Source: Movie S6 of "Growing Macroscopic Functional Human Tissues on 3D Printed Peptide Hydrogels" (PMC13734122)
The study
The authors 3D print hydrogels from a synthetic self-assembling peptide, K2, whose nanofibres align along the printing path, and use them as scaffolds on whose surface human pluripotent stem cell-derived cells are seeded and cultured.

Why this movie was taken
It belongs to the cardiac tests. Cardiomyocytes differentiated from human pluripotent stem cells were seeded on a printed, flexible plus-shaped hydrogel made of extruded filaments. A separate movie shows such cells on tissue culture plastic. The view appears to be transmitted light in a round microscope field, with no fluorescent marker described; what the orange-brown colour represents is not stated. Single panel; the first frame shows the centre of the plus and the last is a closer view, so magnification changes during the movie. Culture age, frame interval and scale are not given.

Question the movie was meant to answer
What activity, if any, do the cardiomyocytes show on the printed hydrogel, and how does the scaffold behave with cells on it?

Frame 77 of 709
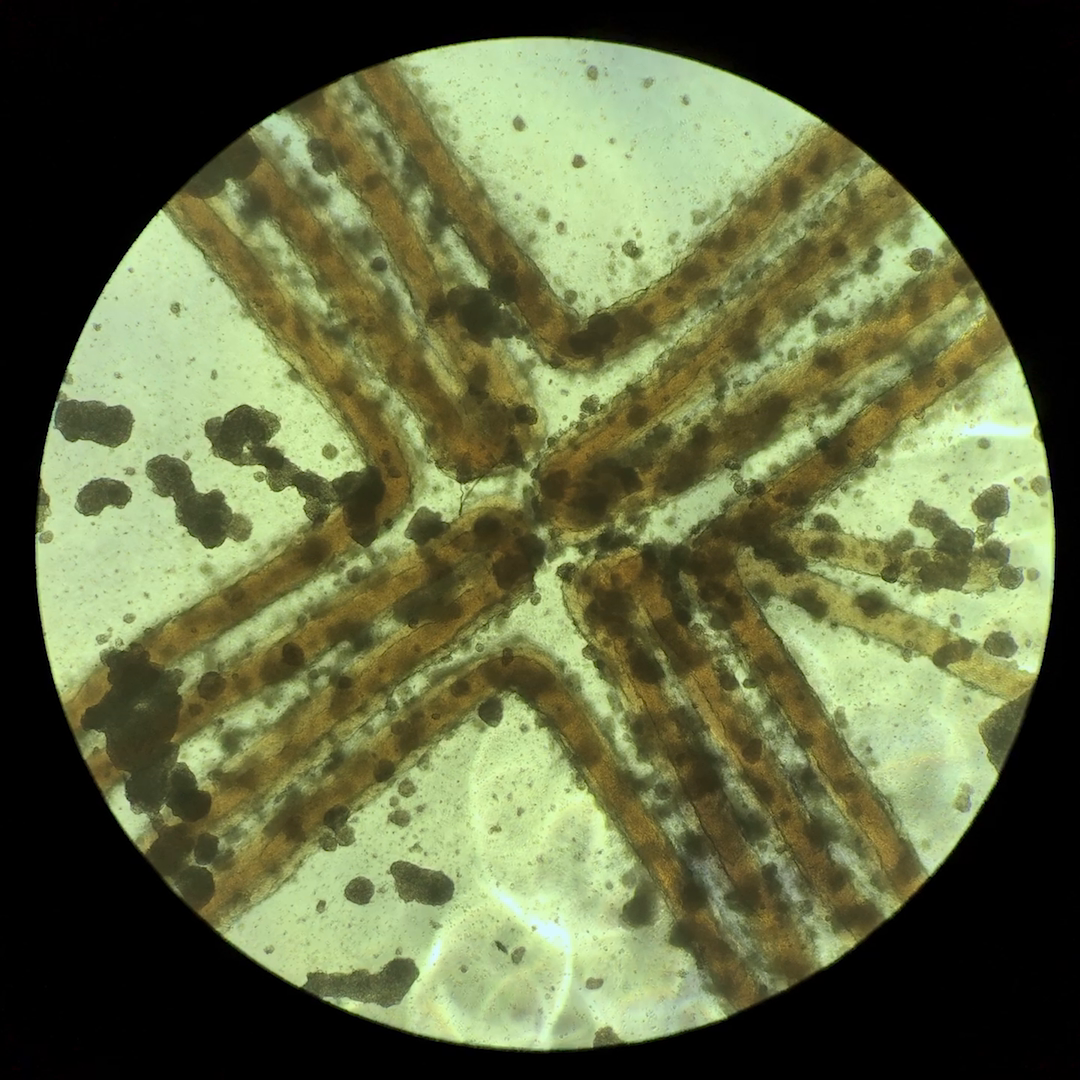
The system is a small engineered heart tissue: cardiomyocytes made from human pluripotent stem cells, seeded on a flexible plus-shaped scaffold of printed K2 peptide filaments. Such cells typically beat without stimulation. Spontaneous depolarisation lets calcium in, the sarcoplasmic reticulum releases more, and sarcomeres shorten; gap junctions can pass the impulse between touching cells. The nanofibres, known from the study to align along the print path, could guide attachment and shortening along each filament. The movie asks whether the cells contract here, whether separate groups act together, and whether their force bends the soft gel.

At this moment the cells are distributed mostly as clumps. Compact aggregates, dark because they are thick, stud the filaments and lodge in the gaps between them, while a fuzzy fringe along many filament edges is probably attached cells or small clusters. Other aggregates lie off the scaffold, so not all seeded cells were captured. The filaments remain distinct and largely parallel within each arm, bending at the inner corners, with two paler strands splaying from one side. Clumps bridging neighbouring filaments could couple them mechanically, but one still frame cannot show beating, electrical coupling or even viability. Rhythmic local shortening would indicate contraction; a uniform shift of the scaffold would suggest drift or handling.

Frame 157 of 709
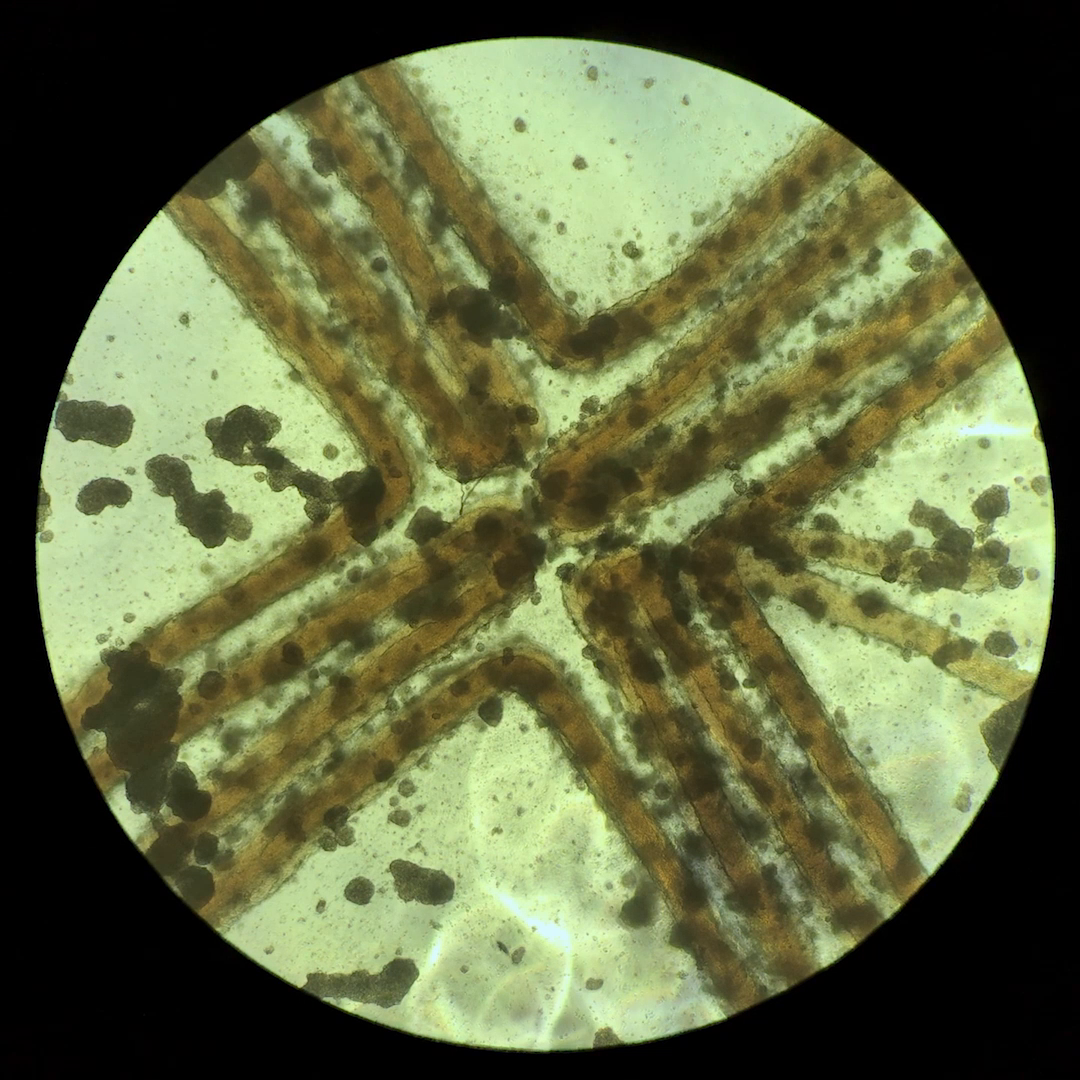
The cardiomyocytes are beating, and they pull the scaffold with them. Twice in this interval, starting near frames 106 and 147, two opposite arms of the plus, one carrying a large dark aggregate and the other bordering the splayed strands, slide toward the junction together, stay drawn in briefly and slip back. They converge by only about one-sixteenth of a filament's width, which is easy to miss by eye. The clumps lying off the scaffold stay put, so this is not the dish shifting.

Each arm moves almost as one piece, its inner end nearly as far as its outer part, rather than shortening along its length. The pull therefore probably comes from cells at or across the junction, with the soft gel springing back when they relax. A third arm shifts slightly outward in time with them. Both arms start within about two frames of each other, as expected if one impulse or one shared pull drives them.

A small unattached particle creeps steadily in one direction and does not reverse with the beats, so it is carried by slow flow of the medium.

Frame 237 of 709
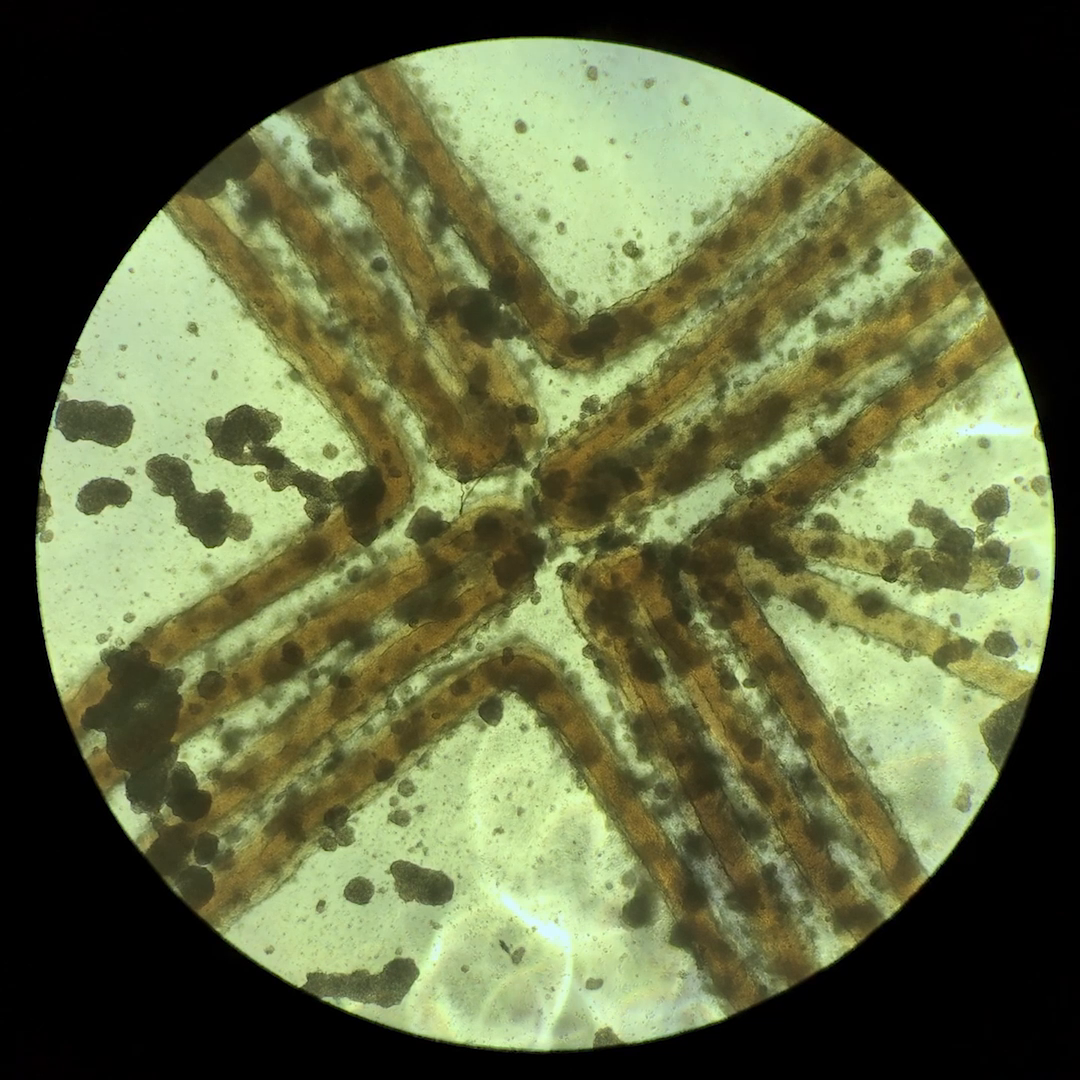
The cardiomyocytes keep beating, and the scaffold contracts and recovers twice more, starting near frames 185 and 221. The same two opposite arms draw toward the junction by about the same small distance and return to rest, so the interval between beats is steady at roughly 37 to 41 frames, about 1.2 to 1.4 seconds if playback is 30 frames per second. Each twitch lasts around 15 frames, and nothing tightens progressively: the gel behaves elastically under a repeated load.

A much weaker movement precedes the first of these beats, near frame 177, and is directed differently, drawing one moving arm toward the arm on the other side of the splayed strands. It is close to the limit of what can be resolved here, but it could be a second group of cells firing on its own schedule.

The small loose particle beside the scaffold moves a little farther along without reversing, which again points to drift in the medium rather than tugging by the beating cells.

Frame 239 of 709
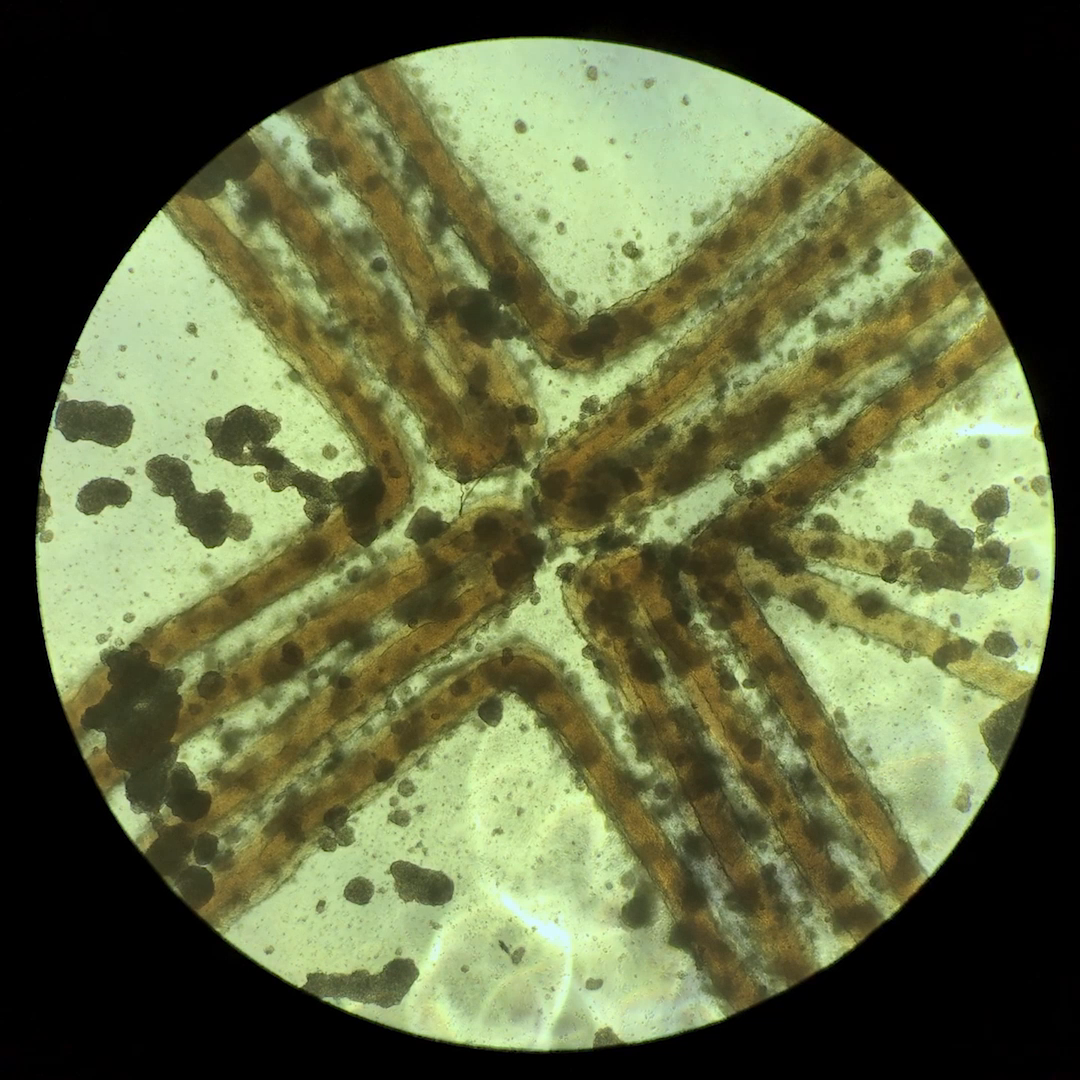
The cardiomyocytes are relaxed across this two-frame step, and the scaffold is back at its resting position. The last contraction ended only a few frames earlier, and with beats about 38 frames apart the next is not yet due. In the arm next to the splayed strands, the clumps between neighbouring filaments keep their spacing and the bend near the junction does not tighten.

This stillness is the pause between beats rather than a sign of inactive or poorly attached cells. During it, calcium is presumably being held in the sarcoplasmic reticulum while the pacemaking cells drift back toward threshold, though nothing in this unlabelled view reports calcium or voltage. That the arms come to rest where they started shows that the gel's elasticity, or its anchorage farther out, restores it after each pull.

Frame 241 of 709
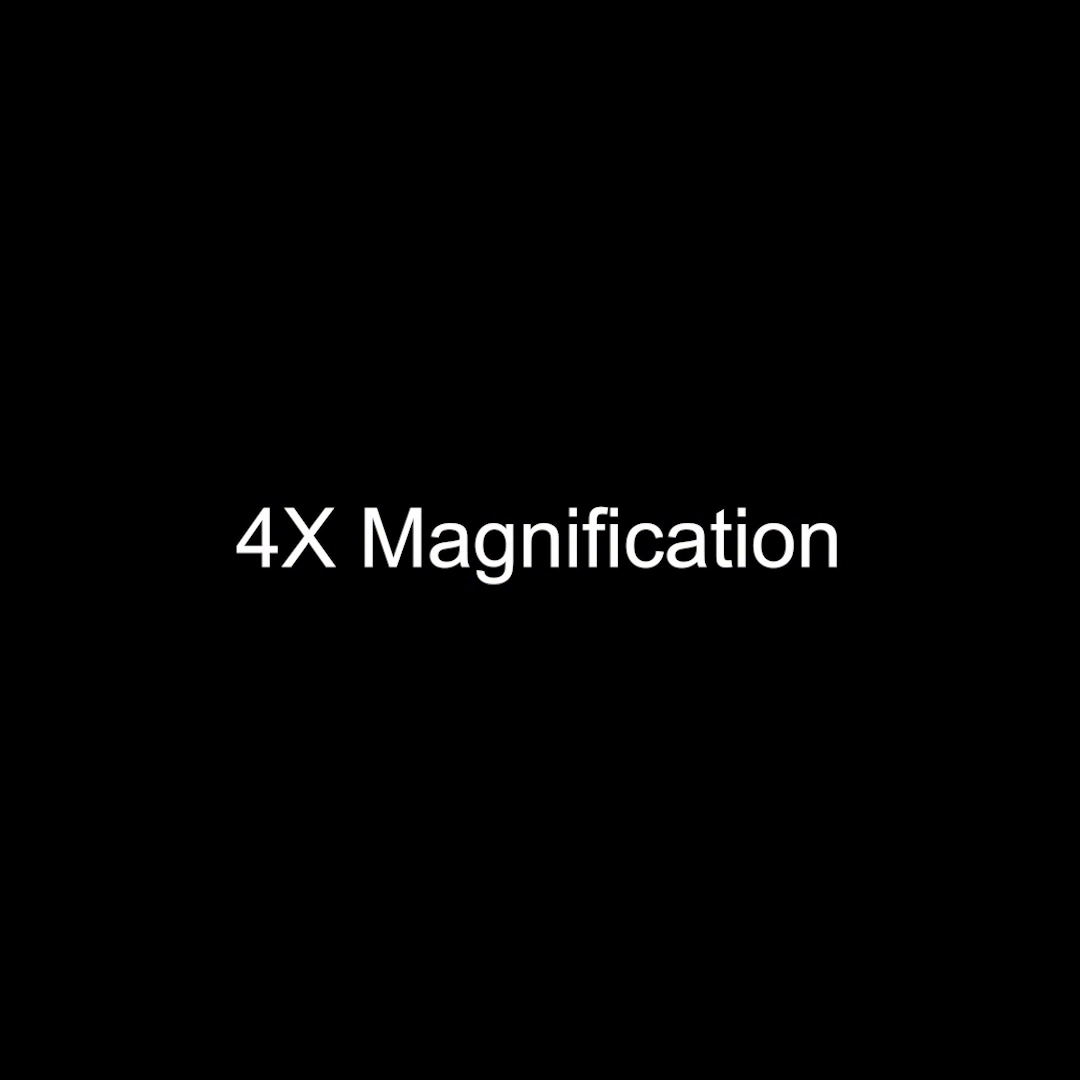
The cardiomyocytes and their scaffold are out of view here: a title card reading "4X Magnification" replaces the tissue, so this interval says nothing about beating, attachment or gel movement. The overview ends with the scaffold relaxed after four small contractions that drew two opposite arms toward the junction.

The card probably introduces a closer view, which matters because the arms moved by only a small fraction of a filament's width. Closer in, it should become clearer where the pull acts: whether clumps lying between arms shorten, whether whole filament ends move, and whether unattached material follows the same rhythm. The cut may also change the region or recording time, so the beat rate seen afterwards need not match the overview, nor would a different arrangement mean that the cells had moved.

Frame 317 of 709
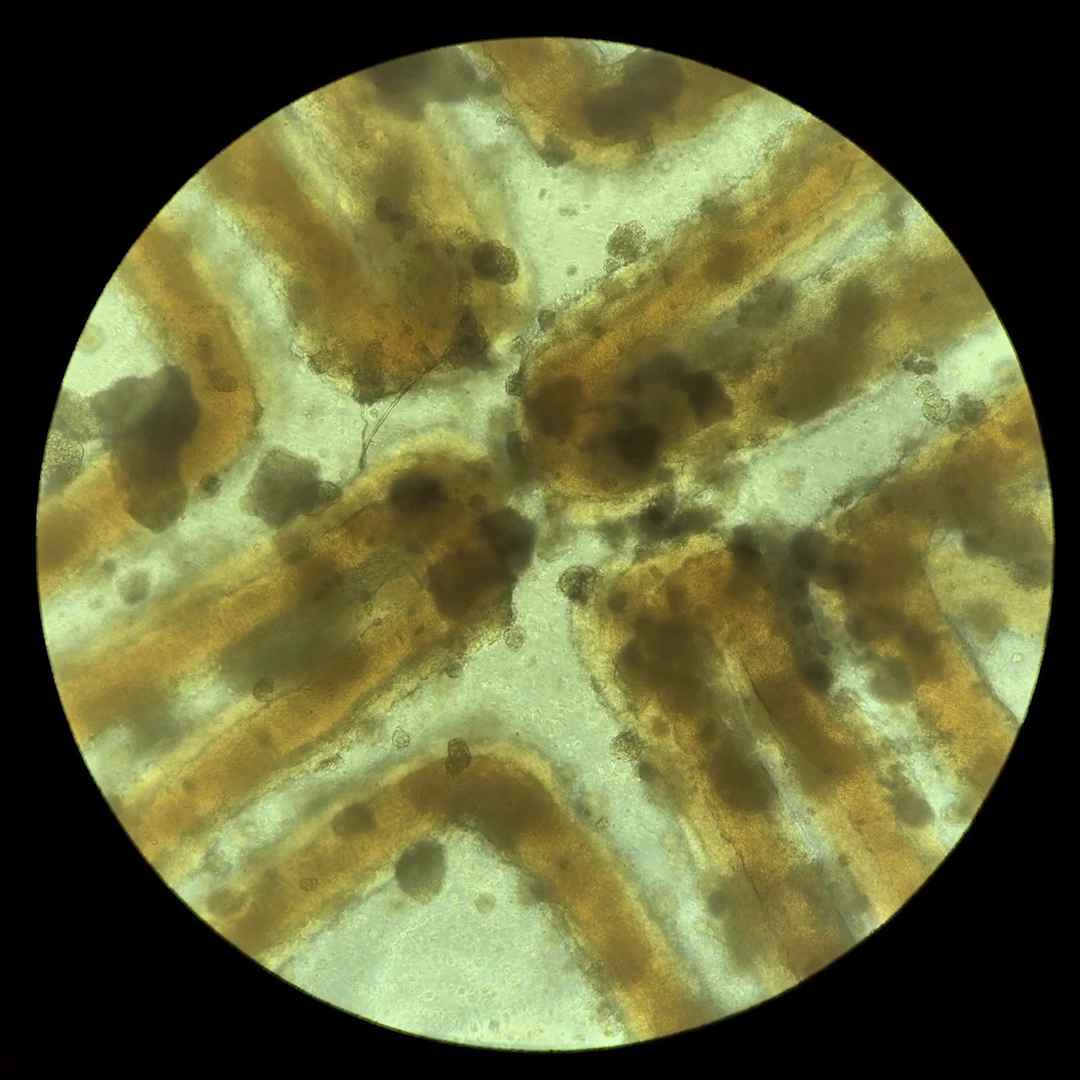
The cardiomyocytes at the scaffold's centre now resolve into aggregates of very different sizes. Large dark masses sit on the hairpin turns where filaments face each other across narrow gaps, while small rounded clusters and a granular fringe line many filament edges. That supports the earlier reading of the fringe as probably cells, though rough gel could contribute. The largest masses are nearly opaque, so many cell layers thick, and in other cultures the core of such an aggregate can be short of oxygen.

Because the facing turns are not visibly fused here, cells lodged between them could provide a mechanical, perhaps electrical, link between arms. One tapered clump sends fine strands across a gap toward the neighbouring turn. They look taut, as a bridge of cells and matrix under tension would, but a drawn gel thread or stray fibre is equally possible.

This first close view follows a cut, so it cannot yet show beating. The strands and gap-spanning clumps are good places to look for rhythmic pulling.

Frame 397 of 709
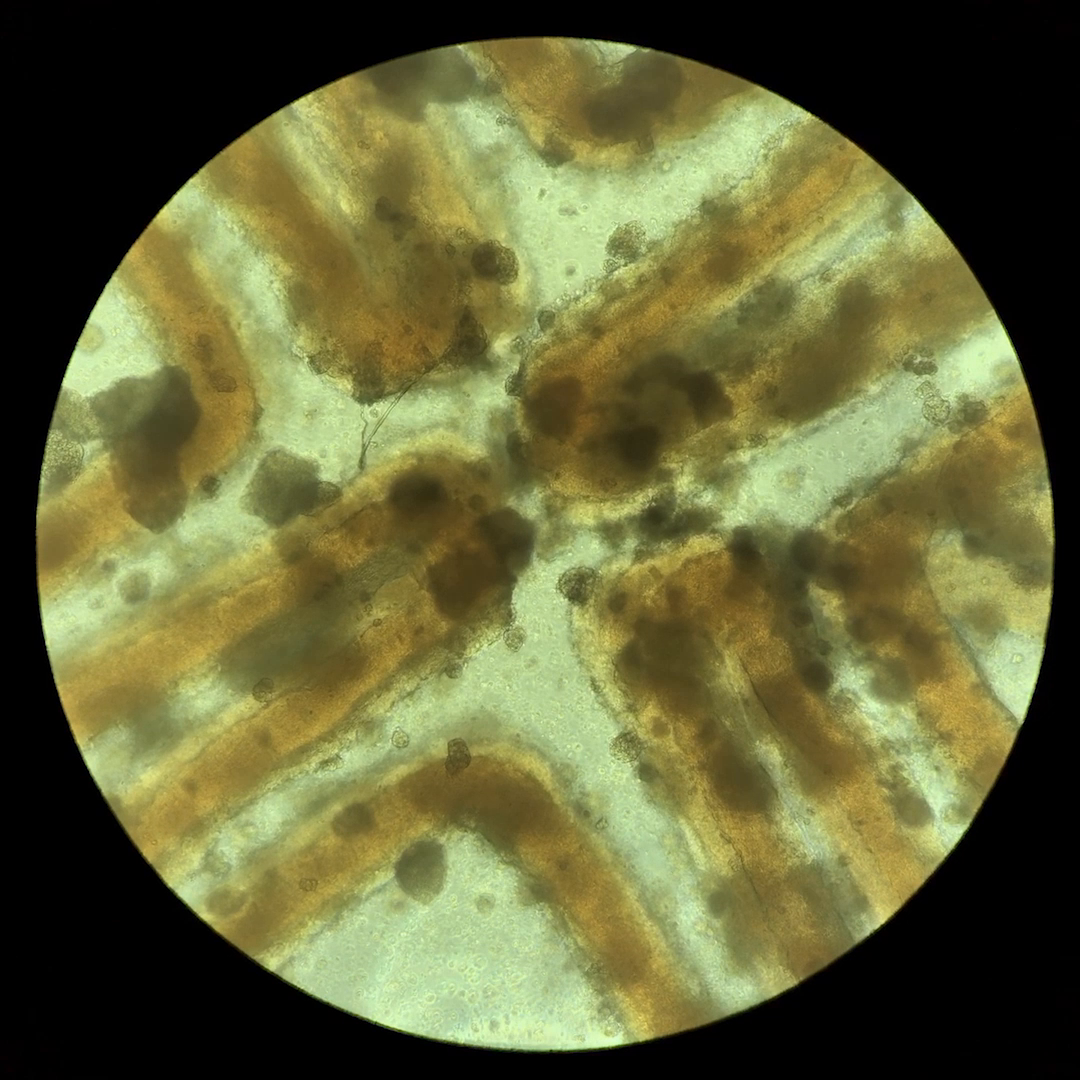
The cardiomyocytes beat in the closer view too, and the central ends of the filaments move with each contraction. Starting near frames 330 and 368, the turn carrying the thick dark masses moves toward the junction, closes some of the gap to the turn facing it and then slides back, by roughly one-sixteenth of a filament's width. The clumps on it ride along without an obvious change in shape, so the gel and its cells move as one attached body. The fine strands from the tapered clump shift with every beat, mostly carried by the arm they hang from; whether they also stretch is unclear.

A smaller pull follows the second beat, peaking near frame 383. In this one a neighbouring arm and the corner beside it draw together, a different pattern from the main beat. That fits a second group of cardiomyocytes contracting slightly later, either on its own rhythm or after a delay in conduction. One such event cannot separate the two.

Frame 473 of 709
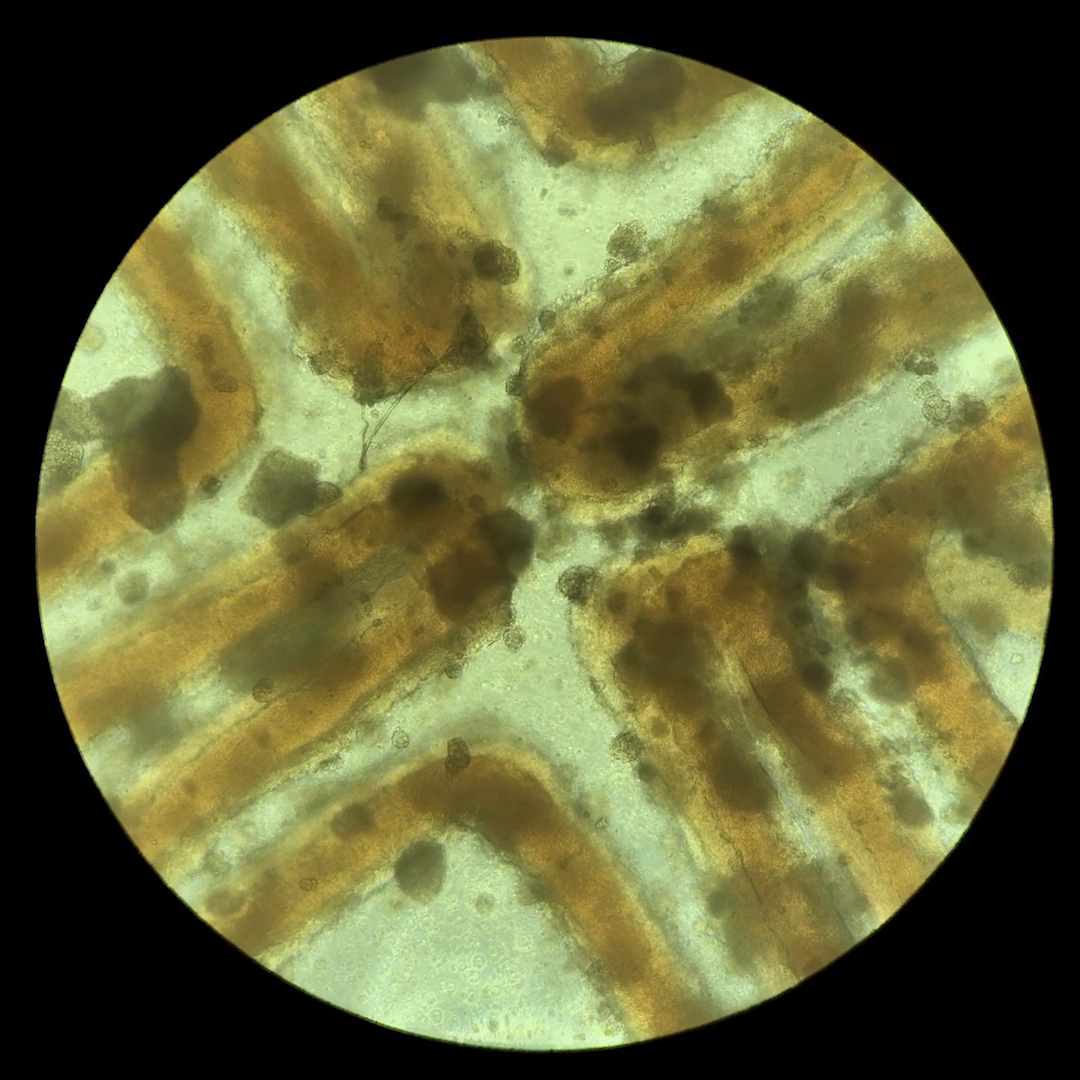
The cardiomyocytes contract the junction twice more, starting near frames 406 and 444, so in this view the beats come regularly, about 38 frames apart. The filament turn with the thick masses again moves into the gap and returns, and the small rounded clusters on its edge move with it by the same distance, which shows that they are attached. Each beat leaves the gap as wide as before.

The smaller contraction of the neighbouring arm recurs near frame 435, about 52 frames after its previous one and shortly before the last main beat, whereas the earlier one came just after a main beat. A fixed conduction delay would keep the two in step. Their changing order instead suggests two groups of cardiomyocytes with separate pacemakers, pulling on the same scaffold without being electrically locked. In other work, two separate spheroids of human cardiomyocytes also beat independently, at 0.86 and 1.54 per second, until both were compressed under a common plate [PMC8313529].

